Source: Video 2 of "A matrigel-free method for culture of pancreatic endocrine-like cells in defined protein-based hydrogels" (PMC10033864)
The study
The authors make recombinant proteins that form hydrogels and carry a cell-binding peptide from fibronectin (PEP-FN) or laminin alpha 3 (PEP-LAMA3). They test them as defined 3D culture matrices for pancreatic cells dissociated from young (about 8-day-old) C57BL/6J mice.

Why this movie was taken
To follow freshly plated dissociated cells in a gel, for comparison with cells in liquid suspension without a gelling agent. By the legend, the gel here is PEP-LAMA3; the companion movie shows PEP-FN, and a mix-up between the two cannot be excluded. Single panel, wide-field transmitted light, no fluorescent marker. One image every 10 min for about 17 h (103 frames), played at 5 frames per second. The red clock at top right runs from 0 to 17:00:00 (hours:minutes:seconds); red scale bar 100 µm.

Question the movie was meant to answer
How do the positions and grouping of the plated cells compare over 17 h in the gel, and is there any change?

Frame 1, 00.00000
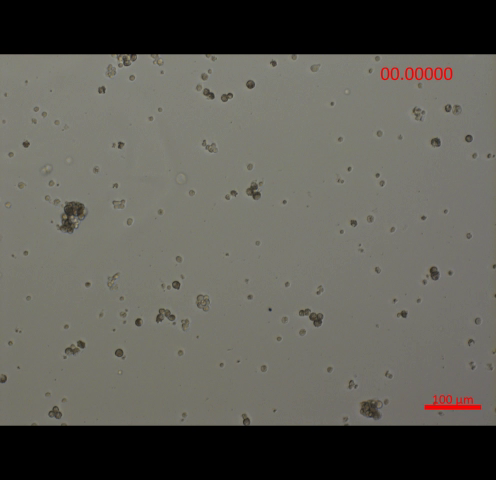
The system is a mixed population of mouse pancreatic cells that enzymes have just separated from their neighbours and basement membrane. In the intact gland, acinar, duct and endocrine cells hold together through cadherin junctions and anchor to laminin through integrins. Dissociation weakens both kinds of contact, leaving cells that tend to round up, and some die without matrix support. In free liquid, such cells can drift, collide and re-adhere into clumps. A hydrogel should limit drift, while its laminin alpha 3 peptide may offer integrins a foothold for survival signalling, spreading or crawling. The movie asks which prevails: cells held where they were plated, or cells that move and regroup.

At time zero the cells are dispersed and unspread. Most are single and round, roughly 8–15 µm across, with no visible protrusions. Others sit in groups of two to eight, and a few compact clumps reach about 50 µm; these are probably incompletely digested fragments or cells that stuck together during handling. Dark, granular cells could be acinar cells full of zymogen, and small irregular bodies could be dying cells or debris, but without markers neither identity is certain. Several cells lie out of focus, consistent with suspension at different depths. Motion cannot yet be judged.

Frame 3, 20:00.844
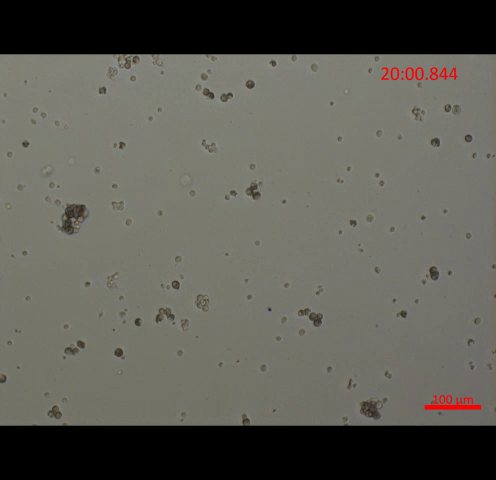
During the first 20 minutes, most of the cells stay where they were plated. Singles and small groups keep the same neighbours and shift only about 1–3 µm, with no visible merging, spreading or protrusions. A 10 µm cell in plain medium would usually sink within minutes and jitter by several micrometres, yet some cells remain out of focus, so the matrix probably holds them at different depths. Contact with the dish floor could also restrain the in-focus cells.

The hold is not uniform. A pale, out-of-focus round body near the middle drifts about 9 µm and a nearby cell about 5 µm, while cells at the left edge move slightly the opposite way, so this is not simple stage drift. The large clump on that side also tilts a little and its bright cells change arrangement. Gel settling, loose pockets or slow rotation could explain this; active crawling is not evident.

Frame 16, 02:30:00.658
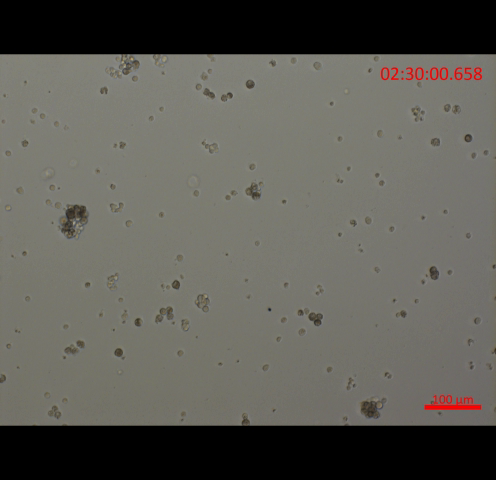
The matrix is still holding most cells in place: singles keep the same neighbours, typically shifting only 1–2 µm in two hours, and none has visibly spread or crawled. The pale, out-of-focus body near the middle drifts another 14 µm or so, mostly in the first 40 minutes, then slows, while the cell below it shifts about half as far. Slowing, shared motion fits gel settling or relaxation better than crawling, which should persist and differ between cells.

The larger change is in cell contents. Dark cells across the field are already fading slowly and in parallel: about half of the dark bodies have lost more than a quarter of their contrast, and a few more than half, while others have barely changed. Pale neighbours stay sharp, so a focus shift is unlikely. If these are acinar cells, they may be losing zymogen by secretion or by slow leakage through membranes damaged in dissociation; the picture cannot tell these apart.

Existing groups also rearrange a little. Small bright bodies become exposed along the lower edge of the large clump, a four-cell group opens into an arc, and a loose pale group at the upper edge comes to lie against its neighbouring clump, although contact does not prove adhesion.

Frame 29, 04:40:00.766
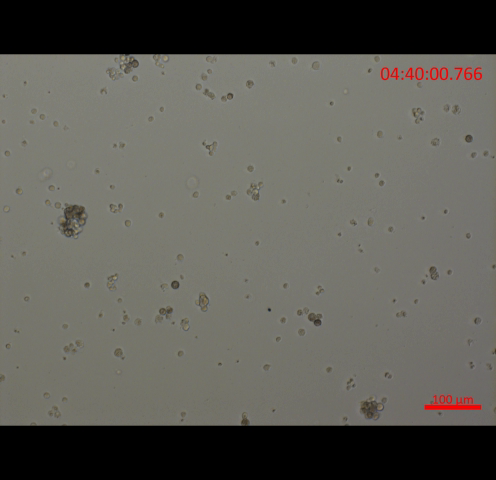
The matrix continues to hold the cells in place while individual cells change state. Most singles move only 1–3 µm in over two hours, the pale body near the middle has almost stopped, and the out-of-focus bodies at the left drift only 3–4 µm.

Most dark cells now lose their dense contents, at two speeds. The common course is gradual, over roughly two hours, so that about two thirds of the dark bodies have lost more than half of their contrast by 04:40. A few go abruptly: a single cell below the middle empties between about 02:50 and 03:10, and the dark cells of the central clump fail in turn, the last contracting into a granular body after 04:20. Some dark cells remain dark. Sudden emptying of a whole cell probably means membrane failure and leakage, perhaps from zymogen-rich acinar cells. The slower, widespread fade could be leakage too, but secretion or digestion of the granules is possible. A viability dye would be needed to confirm death.

One small group tightens from separate round cells into a narrower, brighter body, through either cadherin and actomyosin-driven compaction or shrinkage of dying cells. No separate groups visibly merge.

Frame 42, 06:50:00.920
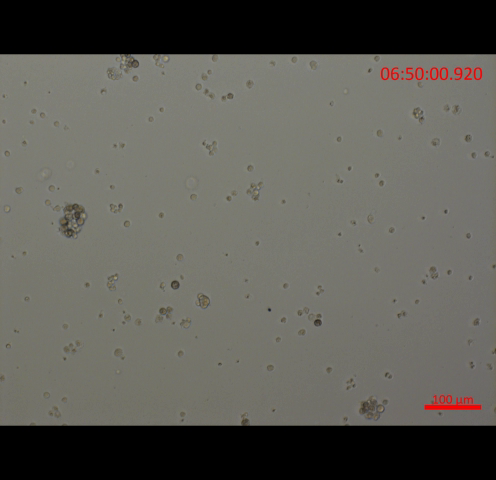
The matrix still holds most cells within about 1–3 µm of where they were, but it does not stop every cell. A small cell absent at 05:00 appears near the right edge at 05:10, first blurred and then sharp, and shifts some 20 µm by 05:40 at roughly 1–2 µm/min, changing between compact, elongated and irregular shapes. It then slows and turns over almost on the spot. That is active crawling, probably by a leukocyte, though nothing marks its identity.

Most of the remaining dark cells lose their contents. In the touching dark pair right of centre, one cell turns pale between about 05:00 and 05:20 while its partner stays dark; the dark single near the upper right pales and looks smaller from about 05:40, and a dark pair farther down becomes pale and granular. The abrupt loss beside an unchanged partner fits membrane failure in that cell, probably delayed damage from dissociation, better than a shared secretory signal.

The group that had tightened draws in its lower round cell between about 05:10 and 05:50 and becomes broader and rounder. This weakens my shrinkage explanation; adhesion and cortical tension could be rounding a live aggregate, though rotation could look similar. A few singles shift 5–7 µm, but no separate groups merge.

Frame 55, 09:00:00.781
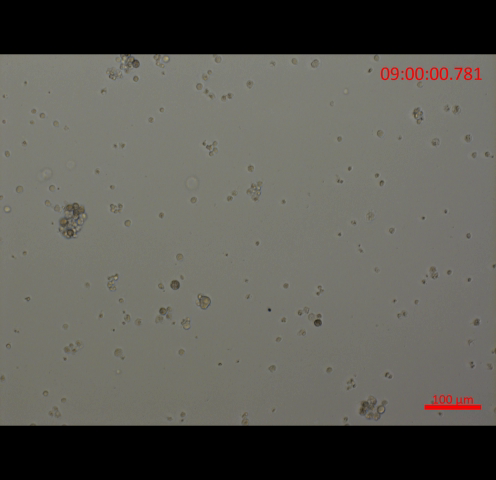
The matrix still holds the cells where they were plated, and most singles and groups keep the same neighbours within a few micrometres. The pale body near the middle is now stationary, although the cell below it shifts about 6 µm away. The small crawling cell near the right edge stops: from about 07:20 it is a compact, dark, round body that stays put, so it has either come to rest or begun to die. Another small, irregular cell enters from the lower edge at 08:30 and moves about 0.5 µm/min. No plated cell has clearly spread, and no separate groups merge.

Cells keep deteriorating one by one, in at least two ways. A dark single below the large left clump pales progressively between about 06:50 and 08:00 without swelling, probably as its contents leak. A round single farther down instead collapses between 07:00 and 07:30 into a small, irregular body that then darkens and persists, which suggests apoptotic shrinkage, though no marker confirms it. The large dark single below the middle keeps its contents but becomes mottled.

The group that had rounded up now looks smoother, with one broad body dominating, so compaction or swelling of one cell are both possible. The loose group at the upper edge looks ragged again, so it has not compacted stably.

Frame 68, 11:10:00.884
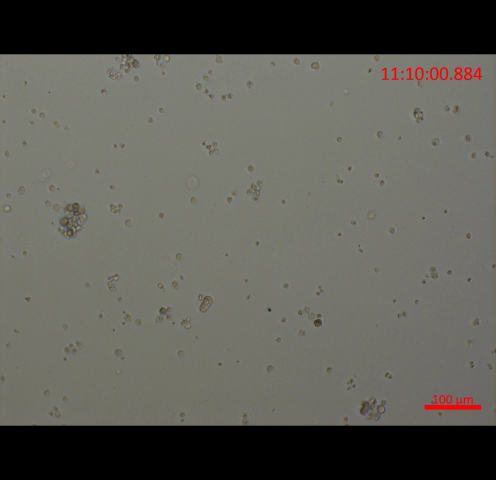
The matrix keeps nearly all cells where they were plated, while two neighbours below the middle behave very differently. The large dark single that had become mottled dies in steps: it still holds its dense contents at 09:40, is pale but still full-sized at 10:00, and by 10:30 is a small granular remnant. Membrane failure with leakage of granules, then collapse of the emptied cell, fits this order better than secretion. A dark cell on the upper clump pales more slowly, between about 10:20 and 11:10.

The nearby rounded body keeps its shape until about 10:30, then lengthens, and by 11:10 is a bean shape roughly 34 µm long with its small attached cell still in place. A round lobe stands out at its lower end at 11:00, so cells held in the body may be regaining separate outlines. Living cells remodelling their actomyosin cortex could do this, though rotation could look alike; no cleavage furrow is clear enough to claim division.

Other cells show activity too. A single right of centre pushes out pale lobes at 09:20 and on its opposite side at 10:30–11:00, withdrawing each within about 30 minutes, which looks like large blebs; it is round by 11:10. The crawler at the lower edge leaves the field by about 10:00, and a small cell creeps in at the left edge. No separate groups merge.

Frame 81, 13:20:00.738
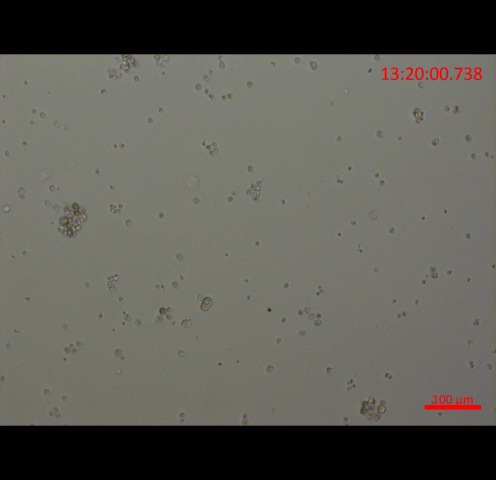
The matrix still holds nearly all cells in place while late deaths continue. The surviving dark member of the pair right of centre keeps its dense contents through 11:50, then is pale and granular by 12:20, almost seven hours after its partner. Two touching cells failing so far apart supports cell-by-cell membrane failure over a shared trigger. The emptied cell keeps its place beside its neighbours, with no collapse yet. The single right of centre that had been pushing out lobes stays round and quiet.

One cell is crawling. The small cell that came in at the left edge advances about 23 µm, takes on an elongated shape from about 12:40, and by 13:10 lies against a round single cell without stopping there. Its steady direction and changing shape mark it as live and motile, although its type is unknown.

The bean-shaped body near the middle shortens to roughly 29 µm and shows two rounded lobes in contact. It may be two adhering cells reorienting or drawing together; a late division cannot be excluded, but no furrow was seen forming. At the upper edge a cell shifts about 12 µm into the field, and a smaller cell touching it follows behind, as expected if the two adhere. No separate groups merge.

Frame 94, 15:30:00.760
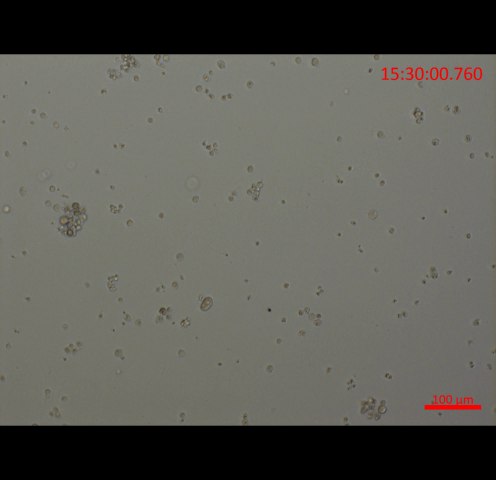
The matrix still holds most of the population, with singles and groups keeping the same neighbours within a few micrometres, but one cell migrates freely through or over it. The small elongated cell that came in at the left edge slips past a round single cell and travels nearly 80 µm, about 0.6 µm/min, to lie just above the large left clump. It alternates between compact and stretched shapes, as a crawling cell does, and neither sticks to nor joins what it passes. It is probably a leukocyte or a stromal cell.

Two touching cells at the upper edge draw together. They form an unequal pair about 26 µm long until 14:40, the junction between them shortens and broadens, and by 15:30 they are one rounded body of about 18 µm. Adhesion with cortical tension would pull live cells into such a doublet, although overlap or engulfment could look similar. The two-lobed body near the middle becomes a smoother oval in the same period, perhaps by the same means, with no support for a recent division.

The small group beside it goes the other way: a pale, swollen outline at 13:20–13:50 gives way by 14:00 to smaller, sharper, bright bodies, probably dying cells shrinking or fragmenting. No separate multicellular groups visibly merge.

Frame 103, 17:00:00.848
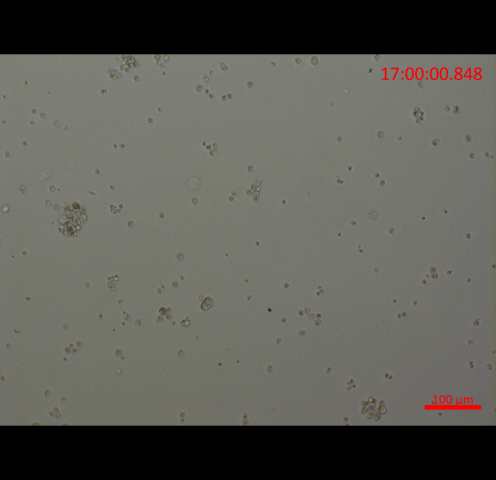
The gel still holds nearly the whole population while the one crawling cell carries on. It passes the upper end of the large left clump without joining it and finishes about 50 µm farther on, averaging about 0.5 µm/min, fastest up to about 15:50 and slower after the clump. No neighbour moves with it, so gel flow cannot explain this. A leukocyte or stromal cell is likely, but its identity is unproven. Macrophages can cross matrices with or without integrin grip, depending on matrix structure (PMC6167950), so crawling alone does not show that the laminin peptide is used.

Deaths continue in the left clump: a dark inner cell pales between about 15:50 and 16:20, a dark cell at its lower end becomes mottled from about 16:20, and a large rounded cell loses contrast by 17:00, though rotation could hide some of this. The oval body near the middle keeps its size. The pair that rounded up at the upper edge lengthens slightly to an oval but stays joined. A thin point on the central group persists unchanged, so it is not a new protrusion.

Over 17 hours, most cells stay dispersed and unspread, and no separate groups visibly merge. That fits matrix confinement, but cell death would also limit regrouping, and laminin signalling is not tested here.

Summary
Dissociated pancreatic cells have lost most of their normal junctions and basement membrane, so their position now depends on the gel and on any contacts they keep or rebuild. Over 17 h, most stay round, unspread and beside their original neighbours, as expected if the matrix confines them. A pale out-of-focus body near the middle drifts about 20 µm, mostly in the first 2.5 h, then nearly stops, probably as the gel settles.

Cell condition changes far more than position. Dark, dense cells begin fading within the first two hours, most of them gradually; about two thirds have lost more than half of their contrast by 04:40. A few empty abruptly, at about 03:00, 05:10, 10:00 and 12:10, probably through membrane failure in damaged, perhaps acinar, cells. Losses inside the large left clump go on to 17:00, when a few cells are still dark. One group below the middle tightens by 04:40, rounds by 09:00, elongates by 11:10, becomes two-lobed by 13:20 and is a smoother oval from 15:30. Three small cells crawl: near the right edge (05:10–07:00), at the lower edge (08:30–10:00), and from the left edge past the large clump (about 09:00–17:00).

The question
Most cells hold their positions and grouping for 17 h: the frames at 00:00, 02:30, 09:00, 13:20 and 17:00 show the same scattered singles and small groups, and the count of separate objects stays near 120. Change is mostly inside existing groups. Two touching cells at the upper edge draw into one rounded body by 15:30, and a loose group comes to lie against its neighbour by 02:30, but no separate multicellular groups visibly merge.

This movie contains no liquid control, but the paper's suspension movie shows one: there cells and clumps keep moving and gather, and separate objects fall from roughly 120–135 to about 95. The PEP-FN movie holds its groups in place like this one, apart from a few elongated crawling cells. The difference in lateral position is therefore clear. Depth is not measured, cell density and starting clump size differ, and widespread deterioration could itself limit regrouping. The movie cannot separate physical confinement from laminin-peptide adhesion, or confirm which gel this is.

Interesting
1. Dark cells lose their contents by a slow, widespread fade and by sudden emptying; two touching cells right of centre fail almost seven hours apart (about 05:10 and 12:10). The sudden losses could mean delayed, cell-by-cell death of zymogen-rich acinar cells, and the slow fade secretion, leakage or granule digestion. I am confident of the loss, moderately of death in the sudden cases, and unsure of identity. Propidium iodide, annexin V and an amylase or Ptf1a reporter, with and without protease inhibitors, would test it.

2. Touching cells can still pull together. The upper-edge pair rounds up within about an hour, and the group below the middle repeatedly changes shape and ends as a smooth oval. Adhesion and cortical tension could do both, which would mean that the gel limits meeting more than joining; rotation, overlap, swelling or engulfment remain possible. My confidence is moderate for the pair and lower for the group. Confocal imaging of membrane, nuclei and E-cadherin, with myosin inhibition, would help.

3. The matrix stops most cells but not all. The cell from the left edge covers about 150 µm, up to about 1 µm/min, and leaves the cells it passes where they are. Confidence is high for crawling, low for identity; a leukocyte or stromal cell is likely. Faster imaging with CD45 and PDGFRα labels, plus integrin blocking or a scrambled peptide, would test identity and adhesion.

